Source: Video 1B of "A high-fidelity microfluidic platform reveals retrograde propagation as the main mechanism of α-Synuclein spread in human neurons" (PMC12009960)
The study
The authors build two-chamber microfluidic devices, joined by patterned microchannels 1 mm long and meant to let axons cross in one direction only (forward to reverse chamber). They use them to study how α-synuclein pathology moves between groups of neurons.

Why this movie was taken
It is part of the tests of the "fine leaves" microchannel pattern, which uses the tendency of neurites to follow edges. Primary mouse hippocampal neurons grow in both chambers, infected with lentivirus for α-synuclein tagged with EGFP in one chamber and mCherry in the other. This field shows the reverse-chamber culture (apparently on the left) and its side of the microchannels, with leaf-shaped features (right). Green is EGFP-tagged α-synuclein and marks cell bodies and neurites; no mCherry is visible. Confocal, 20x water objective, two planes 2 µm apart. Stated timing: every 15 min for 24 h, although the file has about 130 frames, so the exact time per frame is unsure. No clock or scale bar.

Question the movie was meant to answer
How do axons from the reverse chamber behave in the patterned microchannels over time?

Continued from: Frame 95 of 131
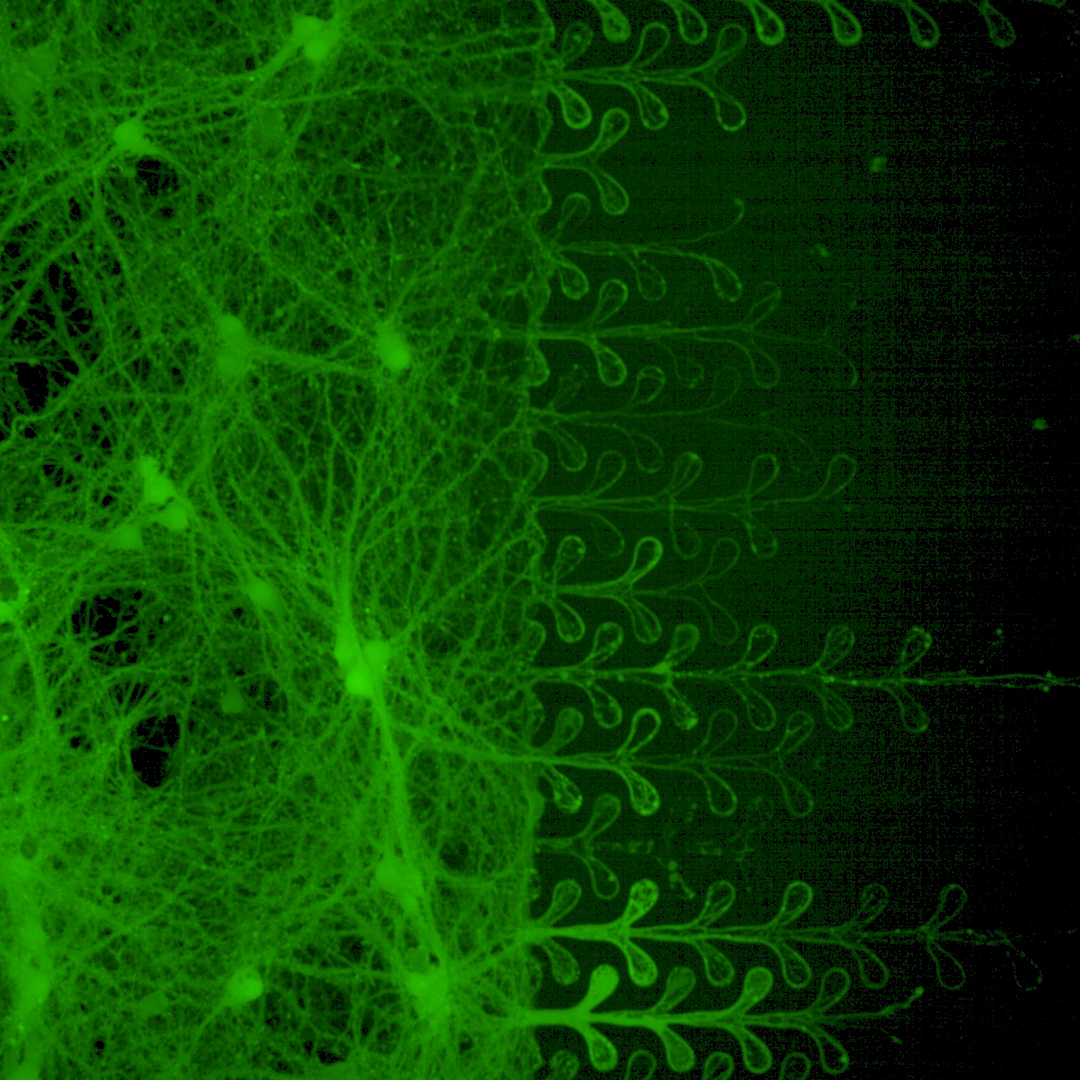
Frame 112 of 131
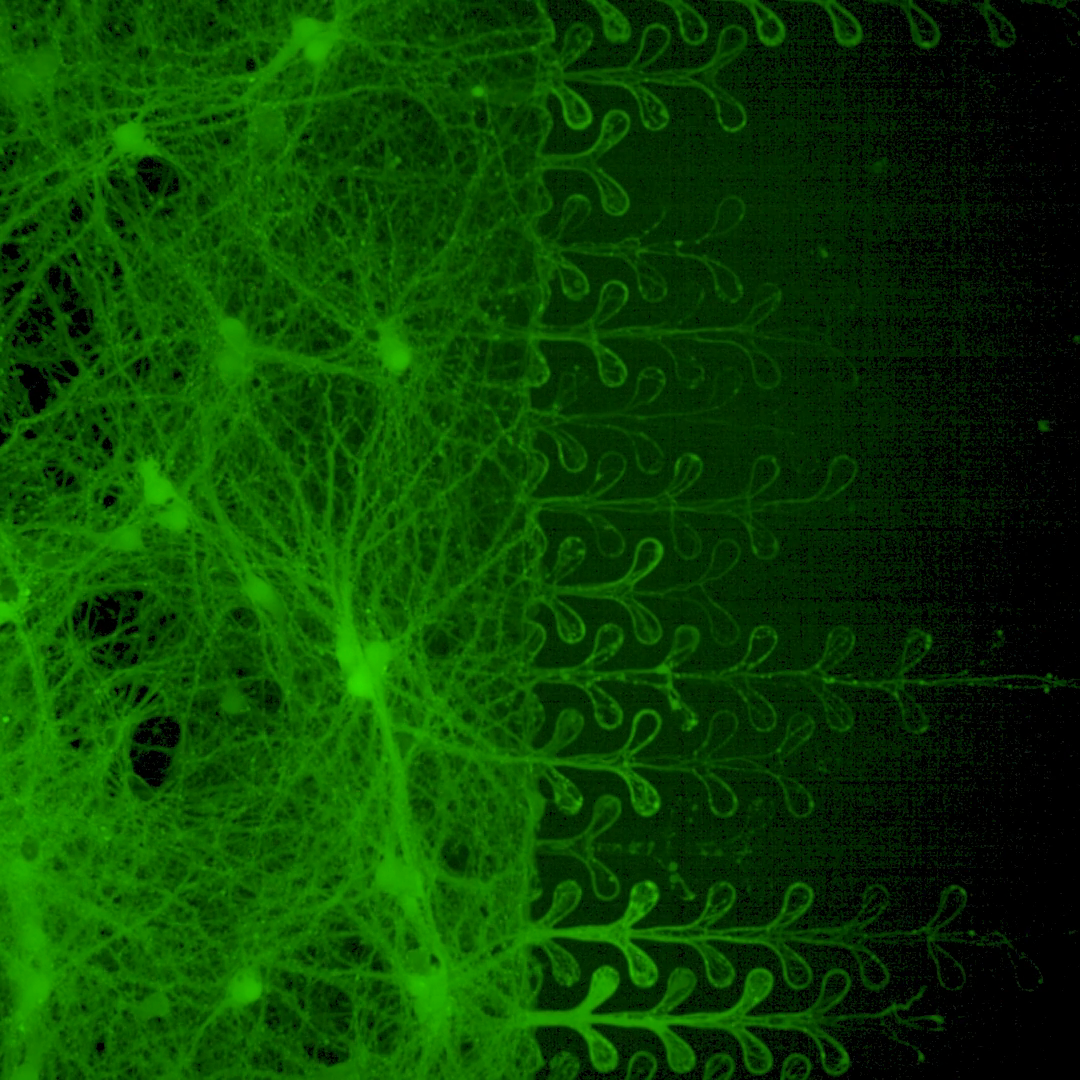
Edge-following is turning one growth cone fully around while another finds a way past. In the third channel from the top, the bright tip in the upper leaf rounded the leaf's end, came down the wall nearer the chamber and reached the stem by about frame 108, leaving an axon that outlines the whole loop. Both leaves of that pair have now turned an axon, supporting the idea that axons on opposite walls are sorted into opposite leaves. A thinner process also entered the first upper leaf of this channel, reached its end by about frame 109 and is already fading, probably withdrawing.

In the lowest strongly filled channel, one process holds in the upper leaf and another has extended in the lower, but a third appeared near the bend of the upper one and now runs along the stem between them, ending in a bright, forked tip. A branch or a follower leaving the bundle has probably taken that route, so capturing the leading process did not seal the channel.

In the longest channel, the material in a packed lower leaf has drawn together, and a compact bright body is climbing the wall toward the stem, either a returning growth cone or the end of a retracting axon. The fifth channel's thin distant process has faded.

In the chamber, fine strands now cross the lower oval gap, while somata stay anchored.

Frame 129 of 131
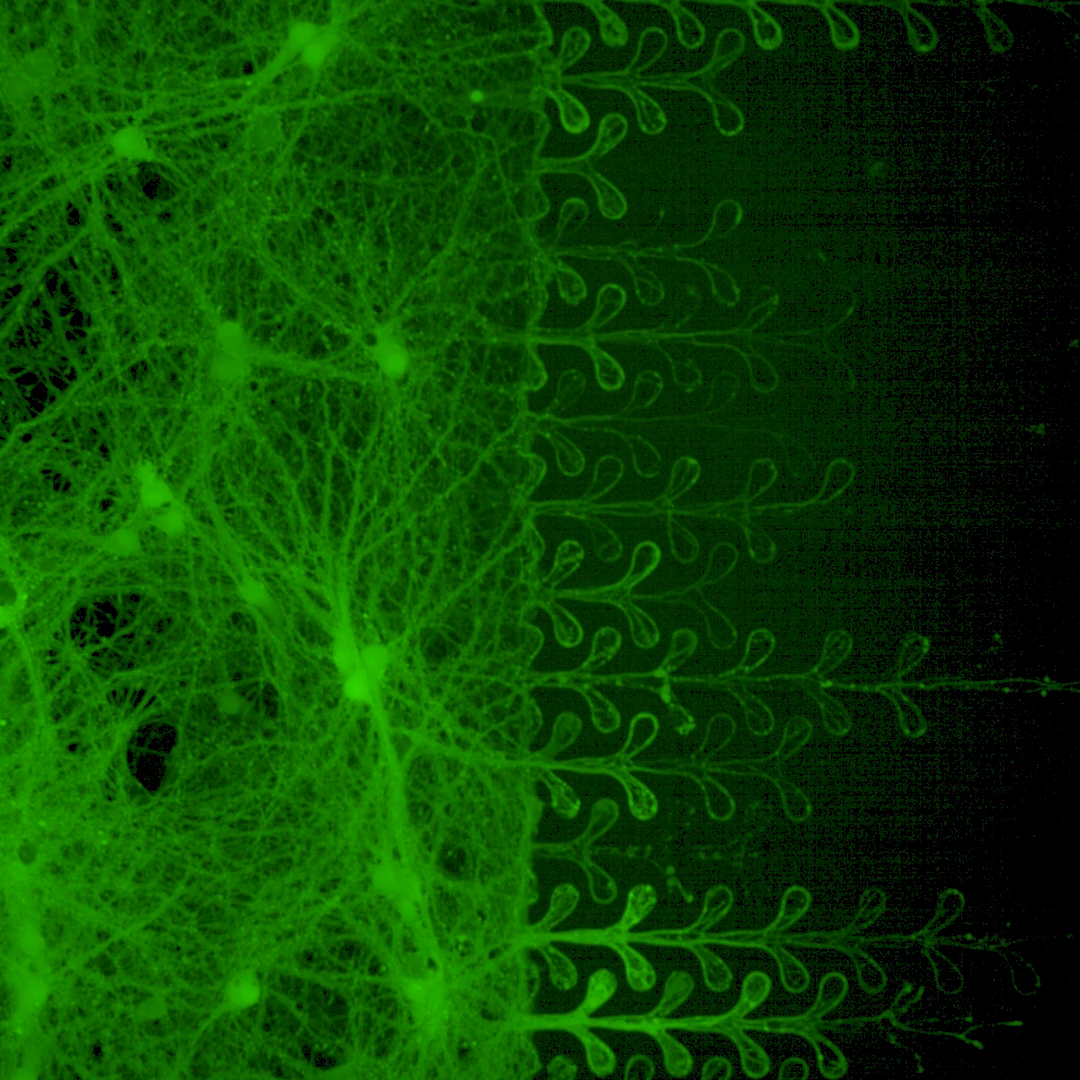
The lead growth cone in the lowest strongly filled channel is still escaping, and it has just branched. Its process advanced along the stem and bent toward the lower leaf of the next pair, where its bright tip stalled. A thin arm then sprouted behind that tip at about frame 127 and ran about half a leaf spacing ahead within two frames, so the front now lies about one leaf spacing beyond its position at the start of the interval. No bright cone was seen approaching along the shaft first, which favours a side branch over a second axon leaving the bundle, though it does not prove it. Either way, one leaf diverts only part of the outgrowth.

In the third channel from the top, a bright body entered the completed upper loop by the wall nearer the chamber, rounded the leaf's end and started down the outer wall, the reverse of the first axon's direction. An occupied leaf can evidently be entered again, from either side.

In the fourth channel, faint processes now curve toward both distant leaves. In the second-lowest, a small bright tip entered the upper distant leaf and faded to an isolated spot, probably a failed attempt.

Most crowded channels still end at the same leaf pairs. In the chamber, neurites keep rearranging around the gaps while somata stay anchored.

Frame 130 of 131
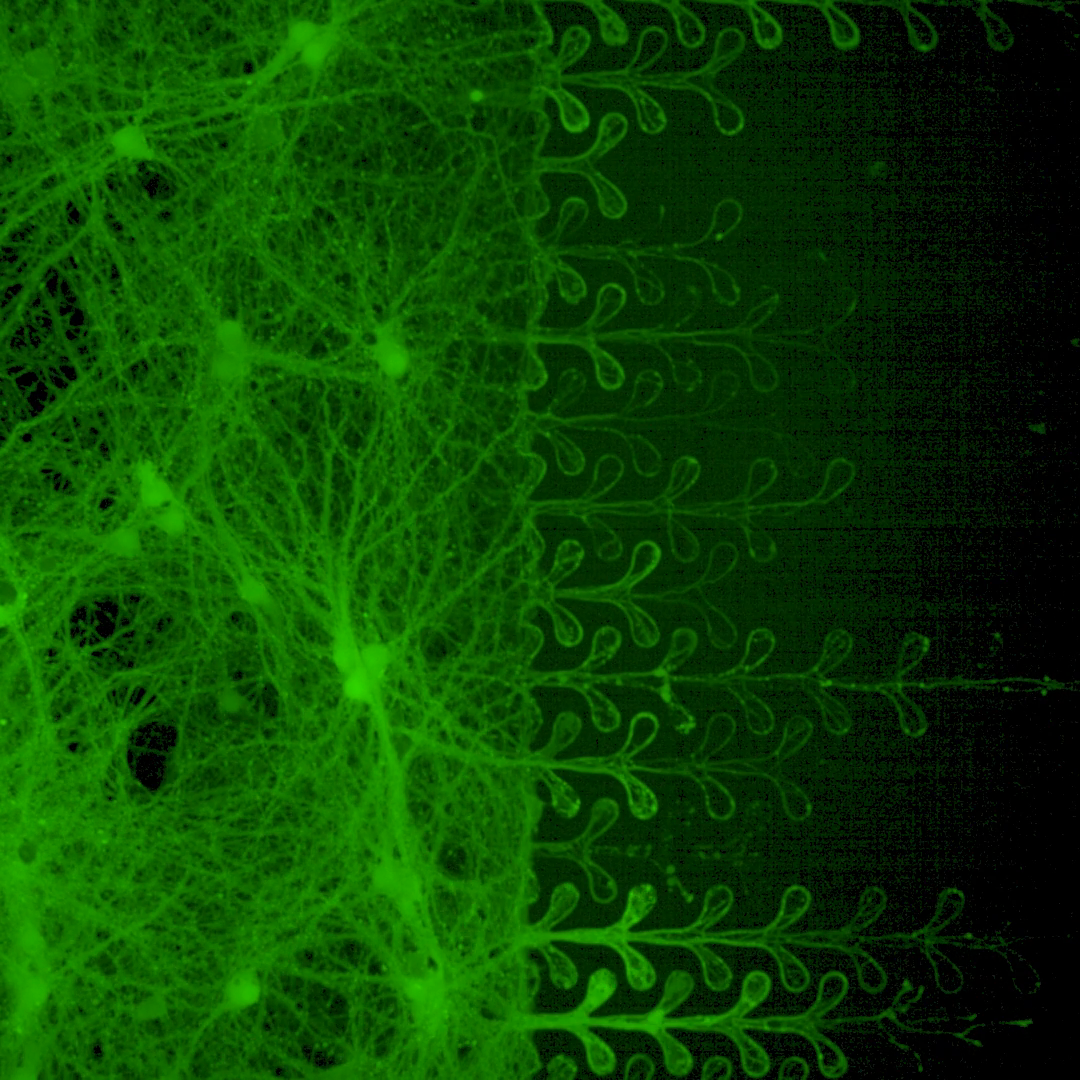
The newest branch in the lowest strongly filled channel leads the escape: over this single frame step (perhaps 10–15 min) its bright tip has moved about an eighth of a leaf spacing farther along the stem, while the arm angled toward the lower leaf has stayed put. That fits growth cones advancing unevenly, with one branch or axon pausing as its neighbour extends.

In the third channel, the bright body circling the upper leaf has moved down the outer wall and now sits as a compact spot near the stem. Its steady progress around the loop suggests a growth cone or a growth-cone-like wave rather than a fixed swelling. Whether it will turn back or continue outward cannot be told yet.

The faint processes toward both distant leaves of the fourth channel remain. The crowded channels, the beaded distant loop and the chamber network are essentially unchanged, so confinement persists alongside this slow escape.

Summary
Hippocampal axons follow microchannel edges because growth cones adhere to walls and stiff shafts resist sharp bends. Each leaf can therefore divert an axon off the stem and turn it around. α-Synuclein-EGFP fills the neurites of infected cells, so unlabelled axons are missed. Timing is uncertain: 130 distinct frames (the last is a repeat) span about 24 h if they cover the stated duration, or about 32 h at 15 min each.

Reverse axons already filled several leaf pairs at frame 1, and most crowded channels kept the same front to the end. Sparse axons changed most. In the third channel from the top, bright growth-cone-like tips rounded a lower leaf twice (frames 1–4 and 29–41) and each ran back along the stem to the chamber end; the upper leaf was rounded at frames 83–108. In the lowest strongly filled channel, a process passed the last filled pair by frame 14, withdrew by about frame 40, and was followed from frame 71 by a brighter one that split and advanced about two leaf spacings between frames 78 and 130. In the broken channel, the outer loops fragmented (lower by about frame 27, upper over frames 52–86) while the innermost loops stayed whole. Somata stayed anchored while chamber neurites rearranged.

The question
Reverse axons enter the channels and follow their edges. Leaves loop many of them, and some are visibly sent back: returns along the stem are clearest in the third channel (frames 4–10 and 40–51) and also seen in the fifth (frames 37–50). Others continue outward, most clearly in the lowest strongly filled channel (frames 71–130), and one bundle had already left the field at frame 1. The leaves thus appear to slow, hold or reverse growth without stopping it completely.

In the companion forward field, labelled axons run mostly along the stems and enter only a few leaves, and their coverage of the reverse chamber rises from about 6% to 10% over the recording. This fits easier forward passage, but label, density and field differ, so it is not a matched control. The answer remains partial: most filling happened before imaging, the far end is out of view, and straight channels are absent.

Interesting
1. Bright bodies travel back toward the chamber. Besides the returns above, slower ones creep along the stems of the longest and second-lowest channels, and a second strand appears behind one. The movement is clear; its identity is less so. They could be growth cones of turned axons, actin waves or retracting ends, or labelled forward axons in the long channels. Actin imaging with single-cell labelling would separate these.

2. Leaves behind the front filled late. In the sixth channel, a growth cone climbed the empty first upper leaf at frames 13–28 and the leaf was fully outlined by about frame 58. The visible moving tip argues against slowly rising EGFP in an older axon. Whether it was a later axon or a branch is open; sparse labelling would tell.

3. Escaping outgrowth branches near a leaf junction. At frame 127 an arm sprouted behind a tip that had stalled at a leaf, and ran about half a leaf spacing in two frames. Branching could let one axon sample both leaf and stem. The split is clear; its single-axon origin is likely but unproven. Single-cell labelling with actin and microtubule imaging would separate branching from defasciculation.

